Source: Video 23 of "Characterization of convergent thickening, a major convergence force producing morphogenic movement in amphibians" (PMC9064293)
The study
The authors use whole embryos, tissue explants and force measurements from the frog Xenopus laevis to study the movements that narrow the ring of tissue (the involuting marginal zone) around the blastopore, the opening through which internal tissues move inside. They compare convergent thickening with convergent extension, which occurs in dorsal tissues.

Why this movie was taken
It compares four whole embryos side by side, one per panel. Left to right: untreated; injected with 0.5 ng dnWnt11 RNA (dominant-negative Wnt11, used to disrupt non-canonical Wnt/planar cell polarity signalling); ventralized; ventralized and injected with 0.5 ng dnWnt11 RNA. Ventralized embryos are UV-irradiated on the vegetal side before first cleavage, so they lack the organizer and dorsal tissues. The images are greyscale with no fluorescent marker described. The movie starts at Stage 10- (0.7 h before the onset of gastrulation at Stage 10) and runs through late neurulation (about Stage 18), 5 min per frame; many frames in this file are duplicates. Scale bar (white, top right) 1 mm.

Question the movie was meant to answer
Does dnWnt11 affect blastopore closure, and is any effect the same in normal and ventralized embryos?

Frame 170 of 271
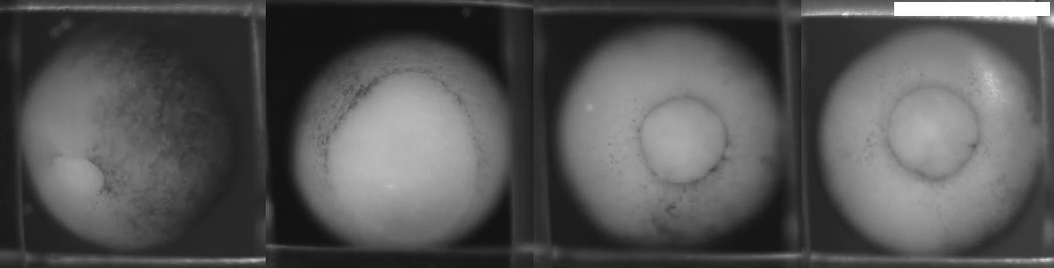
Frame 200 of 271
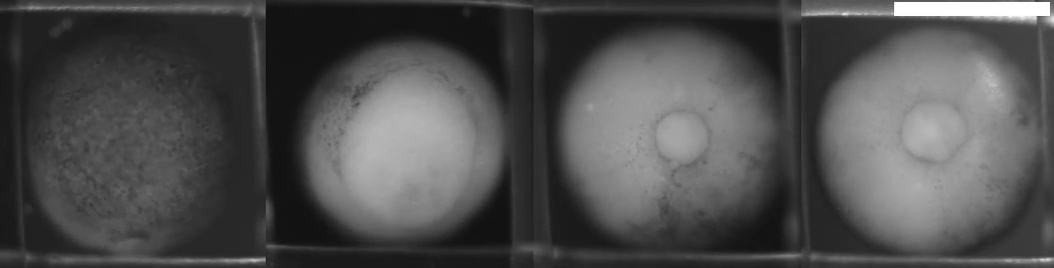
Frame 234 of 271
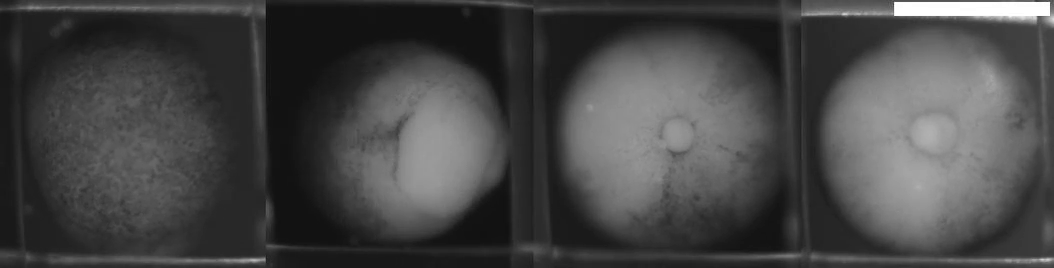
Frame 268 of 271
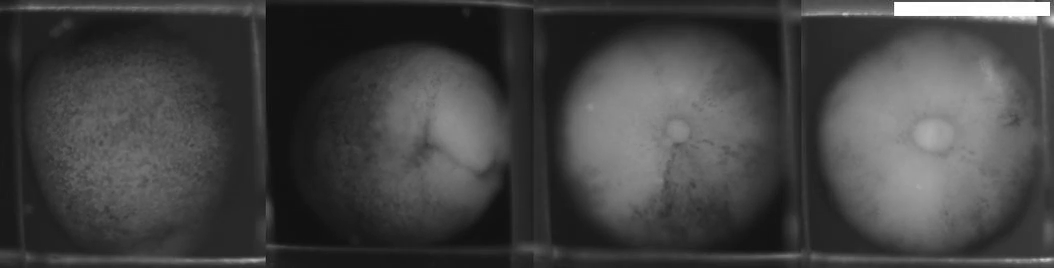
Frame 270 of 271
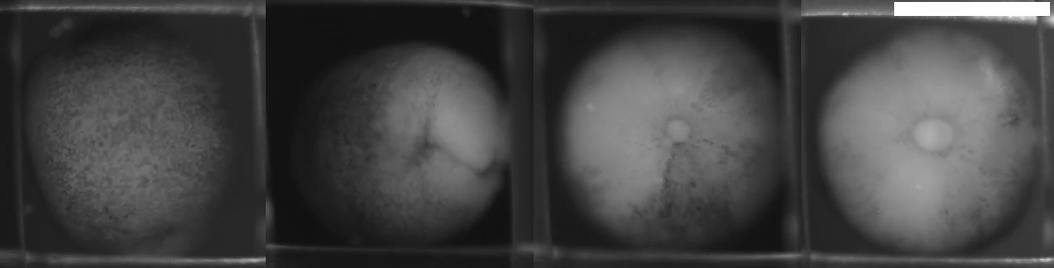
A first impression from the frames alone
Late closure focuses on one pigmented corner opposite the dorsal side, instead of around the whole ring. Seen: scattered pigment beside the rim gathers into a streak, the rim bends into a sharp angle there, and pigmented lines radiate away from the corner while one adjoining flank sweeps over the yolk. The rounded rims of the ventralized embryos show nothing like this. The corner lies on the side opposite the arc that formed first, so it is probably ventral or ventrolateral. Inference: convergence that should be shared around the ring may be concentrated in ventral tissue, which buckles or folds at one point because the dorsal side does not give. A local pucker around a stiff or adherent spot is an alternative.

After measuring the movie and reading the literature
Stalled frog blastopore later narrows from one side
In one frog embryo (1 of 1 filmed) with blocked Wnt11 signalling, the rim of the stalled opening later shortens on one side only and a pigmented corner forms on the probable belly side while the embryo rolls over, and the pigment gathering and rolling also happen, earlier, in the one untreated embryo.

Limits first: this is one embryo, 1 of 1 dnWnt11-injected, normally patterned embryos filmed. No other movie contains dnWnt11. Tissue identity, tension and folding cannot be tested in this film.

The embryo forms its dorsal lip at the lower edge, completes a pigmented ring, then hardly closes. Late on, speckled pigment beside the upper-left rim gathers into a streak and a dark spot, and the rim bends there. The spot is about 141-170 degrees from the first dorsal arc, so it is probably ventral or ventrolateral.

The embryo also rolls. Surface points between frames 206 and 250 fit a 65-degree rotation, fastest at 232-240, which explains much of the flank 'sweeping over the yolk'. Real deformation remains. Before the fastest roll, with all 288 tracked points passing a forward-backward check, rim spacing falls to 0.64-0.88 over the arc running from lower right through the nominal dorsal azimuth and left flank, to 0.85 at the focus, and stays at 0.96-0.98 over the opposite arc. By frame 250 the shortening arc reaches 0.44-0.66 and the focus 0.80; changing the fitted sphere does not alter this. Both ventralized embryos shorten in every sector by the same method.

This goes against the first reader's explanation: shortening is not concentrated at the ventral corner, and the nominal dorsal azimuth does shorten. The corner sits at the border between shortening and non-shortening arcs. The sharpest angle (118 degrees, frame 270, hand-digitised) develops at 240-270, when no shortening is measured near it, so viewing angle or yolk shape may account for that part.

The untreated embryo is the neglected control. It too gathers ventral-rim pigment and rolls, about three hours earlier, and its shortening is also uneven. But there the ventral side shortens strongly, so the injected embryo is not simply late.

I favour a delayed, incomplete and one-sided closure. What drives it is inference.

Replication is thin. The other dnWnt11 embryo in the figure supplement has a tapered ventral rim at Stage 12.5, but its stills end too early. The MHC IIB morphant of Video 22 shows no corner, though its rim leaves view. One ventralized morphant closes as a pointed oval, so angular plugs also occur without dorsal tissue.

The paper reports slowed or stalled closure, plots area to G+8 h and states that normal closure is ventrally biased. In what I read it does not describe this late narrowing; the supplement form adds nothing. Earlier work describes anisotropic closure and failure when CE is patterned but non-functional. Ewald 2004 was not available. This is a new instance of a known kind.

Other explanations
1) First reader's version: convergence concentrated in ventral tissue, which buckles because the dorsal side does not give (about 10%). For: focus opposite the early dorsal arc. Against: the focus sector shortens only to 0.80-0.85, while the left flank shortens to 0.44-0.77 and the nominal dorsal azimuth to 0.88 then 0.54. Not testable: dorsal rim out of view, no sections, no tension data. 2) The late sharp angle is mostly view and yolk-bulge geometry (about 25%). For: 65 deg roll, already straight-sided rim, and no measured shortening at the corner at 240-270 while the angle falls from 147 to 118 deg. Against: one-sided shortening is already present at 206-232, before the fastest roll, with 288 of 288 points passing, and survives changes of sphere. This rival explains the angle, not the shortening. 3) Local pucker at a stiff, adherent or damaged spot, or wall contact (about 10%). For: one embryo; the yolk side touches the right wall. Against: shortening covers about 180 deg of rim; the focus is far from the wall. Not excluded.

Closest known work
Nearest: PMC9064293 (source, opened): the stall after dnWnt11 and the ventral bias of normal closure; what is left as new is the one-sided late shortening after G+8 h in 1 embryo. PMC5896886 (passages read): closure becomes anisotropic from St 10.5, dorsal/dorsolateral sides faster; ventrolateral sectors of tethered explants converge late; patterned but non-functional CE said to block closure. It does not describe, in those passages, late narrowing of a PCP-disrupted embryo. PMC5915173 (passages read): cites Ewald 2004 for PCP disruption in ventral tissue disturbing gastrulation. PMC12715262 (passages read): Sox8 loss in ventrolateral mesoderm leaves open blastopores and excess ventral tissue; no corner in those passages. Ewald et al. 2004 did not come up in a search for its title and was not read; it could already show this shape.

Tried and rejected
My earlier reading that only the left flank shortens was dropped: the nominal dorsal azimuth and sectors 22-52 shorten too. My use of continued angle closure after the roll as evidence against a view effect was dropped: no shortening is measured at the corner then. Automatic radial rim tracing worked for the ventralized rims at 138 and 170 but failed in 208 and 262 (locked on pigment or edge in most), so no late angle comparison exists. First point tracks partly collapsed and were replaced by checked grids. The idea that rims stay round in all ventralized embryos was rejected: 1 ventralized MHC IIB MO embryo closes as a pointed oval. Exposed-yolk area after 232 was not measured because the yolk rolls out of view. Not runnable here: lineage tracing, sections, laser cuts, replicate dnWnt11 movies.

